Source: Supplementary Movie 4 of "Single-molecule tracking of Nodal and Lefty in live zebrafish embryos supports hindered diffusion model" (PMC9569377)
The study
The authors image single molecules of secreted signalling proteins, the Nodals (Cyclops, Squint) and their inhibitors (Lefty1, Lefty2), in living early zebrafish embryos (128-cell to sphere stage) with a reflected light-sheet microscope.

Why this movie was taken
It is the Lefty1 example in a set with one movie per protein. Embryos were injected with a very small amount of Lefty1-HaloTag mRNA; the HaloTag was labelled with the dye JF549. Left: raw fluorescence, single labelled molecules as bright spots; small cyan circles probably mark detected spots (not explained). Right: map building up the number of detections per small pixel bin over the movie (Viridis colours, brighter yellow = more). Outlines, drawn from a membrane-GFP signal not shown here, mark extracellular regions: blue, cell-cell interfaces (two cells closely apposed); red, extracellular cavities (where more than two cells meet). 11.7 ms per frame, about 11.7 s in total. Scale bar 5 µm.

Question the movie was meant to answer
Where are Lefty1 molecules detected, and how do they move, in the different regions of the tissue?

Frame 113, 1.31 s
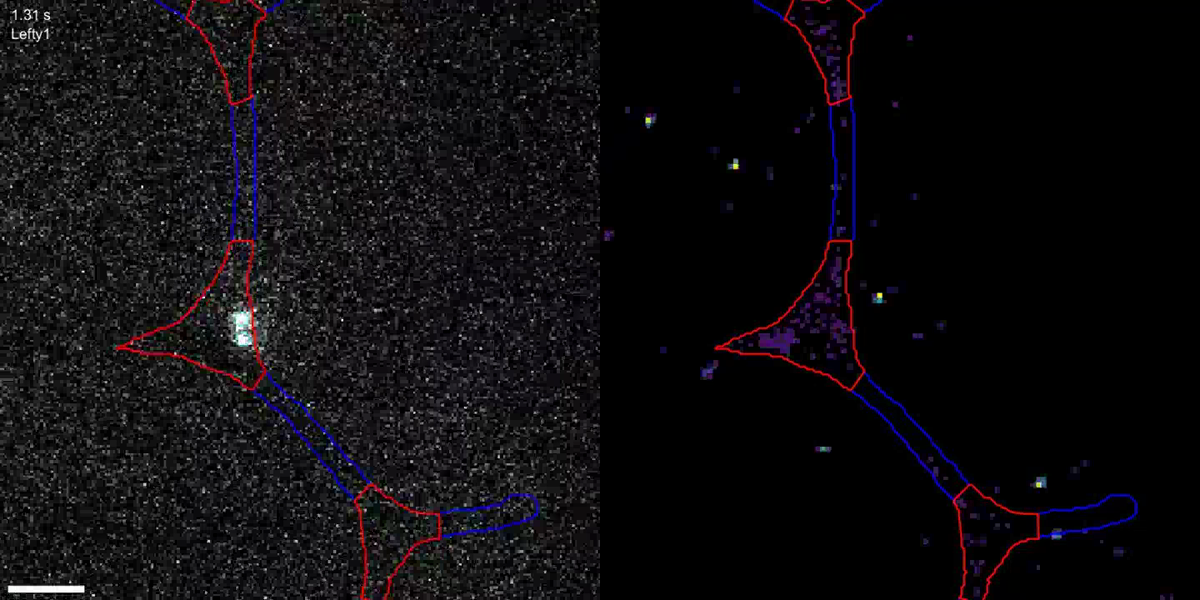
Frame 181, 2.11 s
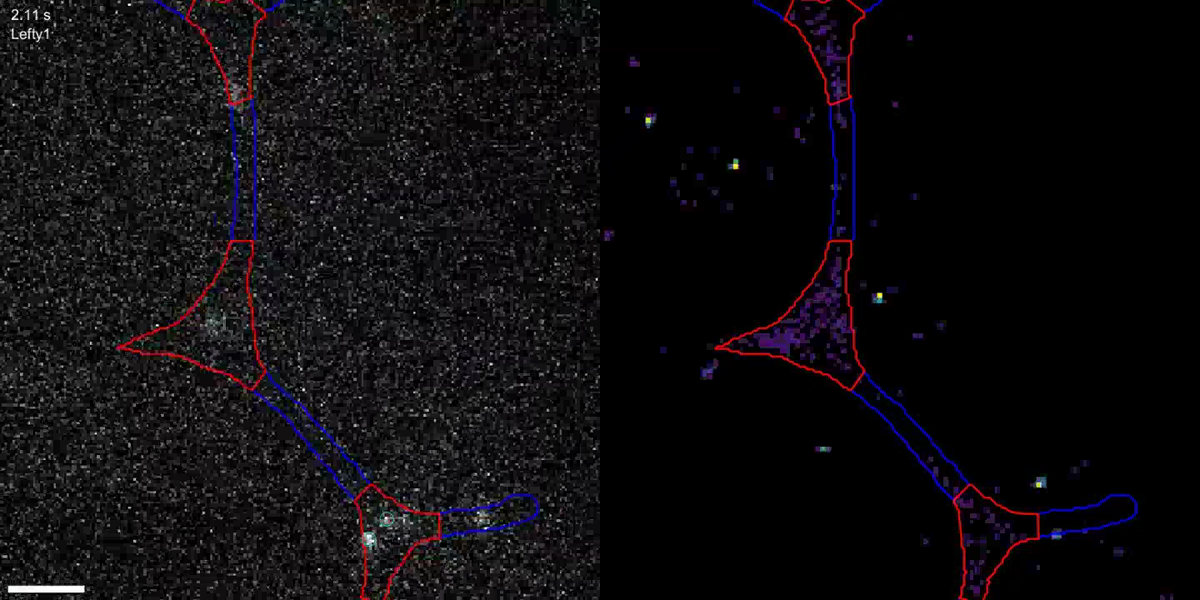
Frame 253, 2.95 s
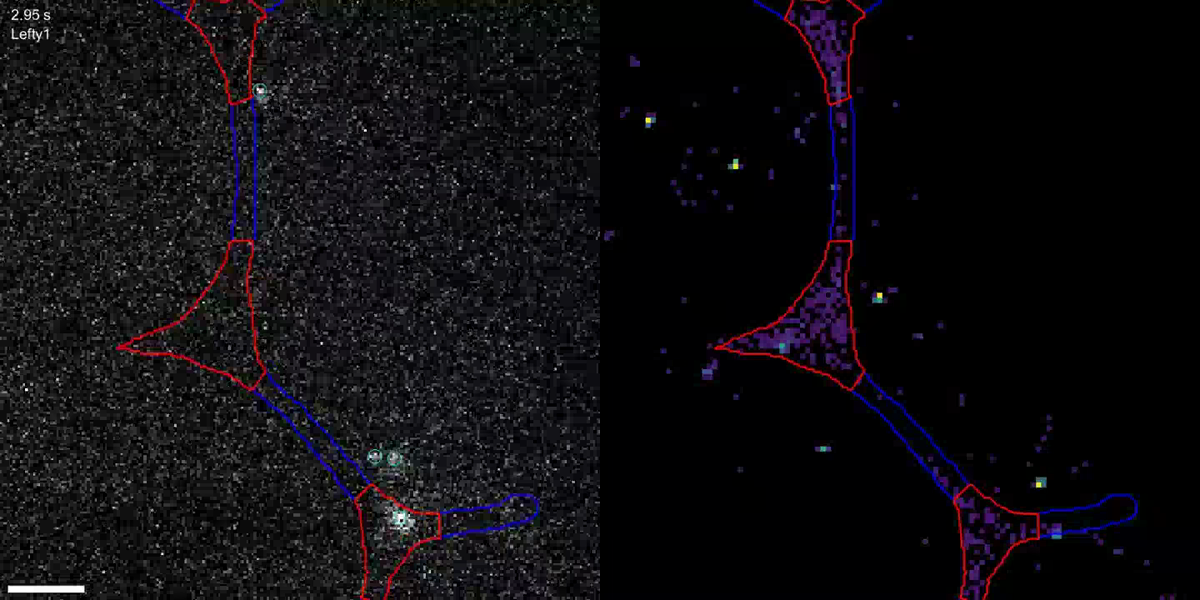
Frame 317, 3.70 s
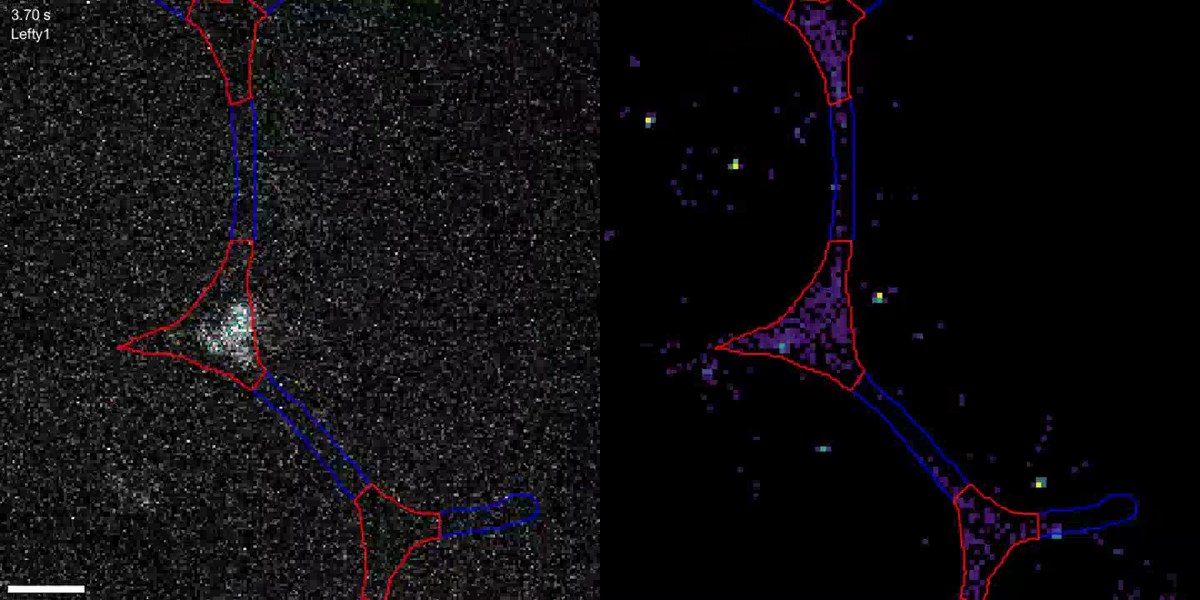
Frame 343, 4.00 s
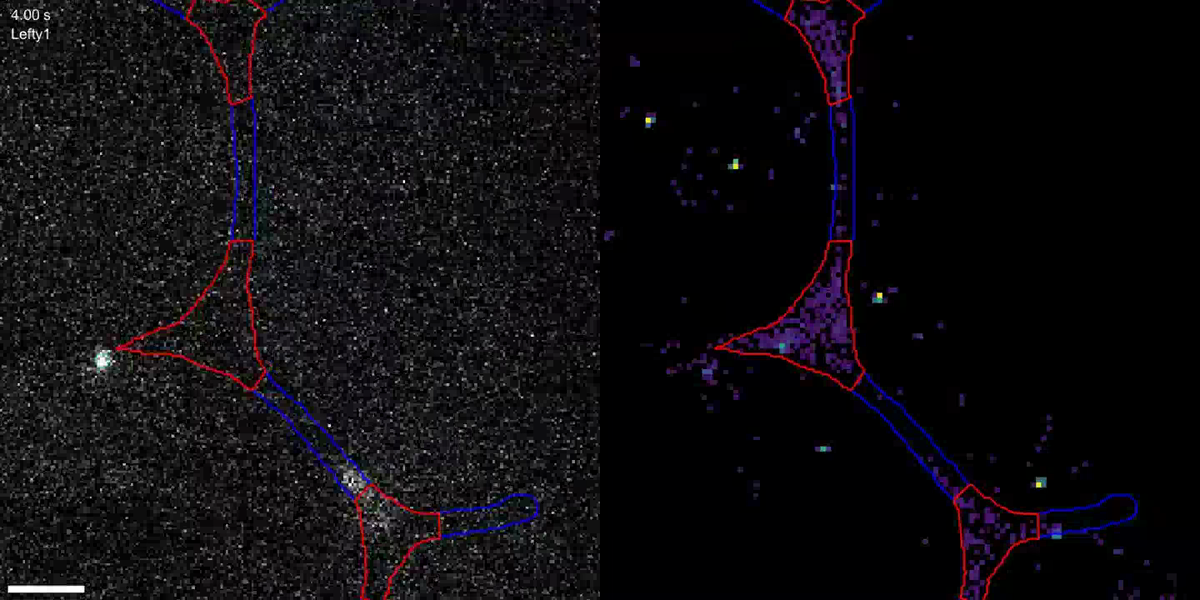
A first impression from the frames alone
Unusually bright, multi-patch Lefty1 signals cross the cavities between nearly empty spells. Seen: at 0.66, 1.31, 3.70, 7.18 and 8.85 s a cavity carries about three to six times the light of one early held spot, according to my notes. The signal is split into patches or spread over several micrometres. Other views are almost empty (2.34, 3.32, 8.00, 8.42 s). Inference: if labelled molecules were sparse and independent, several together should be uncommon. Lefty1 might sometimes travel in groups, as oligomers or on extracellular particles. Patches 1.5 to 2 µm apart that rearrange separately (3.79-3.91, 9.31 s) favour several emitters over one particle. Chance coincidence and one bright object blurred within an exposure remain open.

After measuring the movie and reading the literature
Bright cavity flashes: overlapping molecules, partly unexplained
Bright, patchy flashes of Lefty1 in the gaps between cells are real, and their patches are mostly as bright as one dye and nearly as frequent as chance allows, but the total light varies about twice as much as a simple model of independent molecules predicts, in Lefty1 and Lefty2 alike.

Lefty1 molecules light up the cavities between early zebrafish cells in flashes, and the first reader saw this correctly. All five named events are there: 174k, 169k, 253k and 293k grey units of excess light in the central cavity and 194k in the lower one, against 28-36k for the three brightest early held spots. The light lies in patches 1-3 um apart, between nearly empty views. Laser flicker is excluded.

Why they occur is only partly settled. The control that would decide, secreted HaloTag, was recorded by the authors but is not among the movies.

Three results favour overlap of separate molecules. First, patches are mostly one dye bright: in the central cavity 104 have core light above 15k and 33 above 20k; a one-dye model matched in shape and density gives 157 and 47, while three dyes per particle give 178 and 157 in a box model. Second, three or more patches share a frame 45 times, where Poisson gives 39, so with about one visible patch per frame such crowding is routine. Third, Lefty1 diffuses in cavities at 30 um2/s, between secreted HaloTag and secreted HaloTag-GFP, as a single protein should; that vesicles would be slower is inference.

Other results go against plain coincidence. Total light varies too much in 3 of 3 Lefty1 cavities: variance/mean 43-58k against 24k, and six frames above 200k against 0.45 expected. Broad patches above 40k number 51 against 9. A model in which close patches merge predicts Fano factors of 0.89-0.98; the three cavities have 1.08-1.24, clearly higher only in the top one. Raising the dye brightness, thickening the sheet, or adding 10% three-dye or 30% two-dye particles does not reach the central cavity's light variance, and all but the sheet overpredict bright cores there. In the top cavity a 10% three-dye minority does fit the cores.

The excess is not peculiar to Lefty1. The one Lefty2 movie also exceeds its model in light (24-40k against 12-15k), though its patch counts lie close to the model. Cyclops and Squint movies contain similar bright outliers but were not modelled. A shared optical or baseline cause is therefore at least as likely as biology.

So grouped travel as the rule is contradicted by patch brightness; a minority of particles, or bursts of separate molecules, is not excluded (about 0.15). The paper plots mean detections, not fluctuations. Number fluctuation of diffusing molecules is textbook; only the unexplained twofold excess is left.

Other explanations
1. Most Lefty1 rides on multi-dye particles or oligomers. Against: bright cores predicted 5-16 times too many; bulk diffusion is that of a single protein. For: a light-only two-dye model fits the variance. Probability 0.04.
2. A minority of multi-dye particles. For: compact spots in 2 frames (213: 82k; 113: 61k and 69k); in the top cavity 10% three-dye particles fit the cores (32/16/5 against 32/14/4). Against: in the central cavity the same mix overpredicts them (194/100/56 against 104/33/8), as does 30% two-dye, and neither reaches the light variance (29k, 28k against about 46k). Probability 0.10.
3. Separate molecules arriving together (local density bursts, flow, secretion). For: 3 of 3 Lefty1 cavities exceed the model in both light and Fano, with single-dye patches. Against: no correlation between cavities, short memory. Not specific: Lefty2 light also exceeds the model (below). Probability 0.15 as main source of the excess.
4. Wrong brightness standard or optics. For: held spots span 12-36k; excess appears also in Lefty2 (raw model variance/mean 12-15k; data 24-40k). Against: raising the dye to 45k overpredicts bright cores (240/114/57), 60k more so. So brightness alone is not enough; optics and baseline are untested. Probability 0.4 as main source of the excess.
5. One body blurred in one exposure. Against: neighbouring frames show several patches. 0.05.
6. Flicker or encoding fault: excluded for flicker.

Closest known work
PMC9569377 (opened; source): same data, tracks, mobility, cavity enrichment; no brightness or grouping test. PMC4887204 (opened, one keyword search only): FCS/FCCS of zebrafish Nodal and Lefty; the passage returned says Nodals function as dimers; nothing returned on Lefty grouping. This is the nearest other paper. PMC8307594 (not opened, listing only): FCS plus photon-counting brightness to detect dimers in cells. PMC10565248 (not opened): Fgf8a FCS in zebrafish. What is left as new: only a roughly twofold light-variance excess over a simplified model, cause unknown. Number fluctuation of independent diffusers is established knowledge.

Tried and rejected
My first draft said a 45k dye fits about as well as 36k: wrong, it overpredicts bright cores. It also used Poisson as the main null and called the reader's reading unsupported; the matched model is stricter, so both are withdrawn. Also rejected: two dyes per particle from light alone, contradicted by cores; too-sharp blur model; 6 um sheet; flicker. Checks (memory error) and 14 (no output) were rerun. Models use simplified geometry, depth, turnover and noise, and few runs (3-4 per condition). Supplementary Movie 1 not analysed.

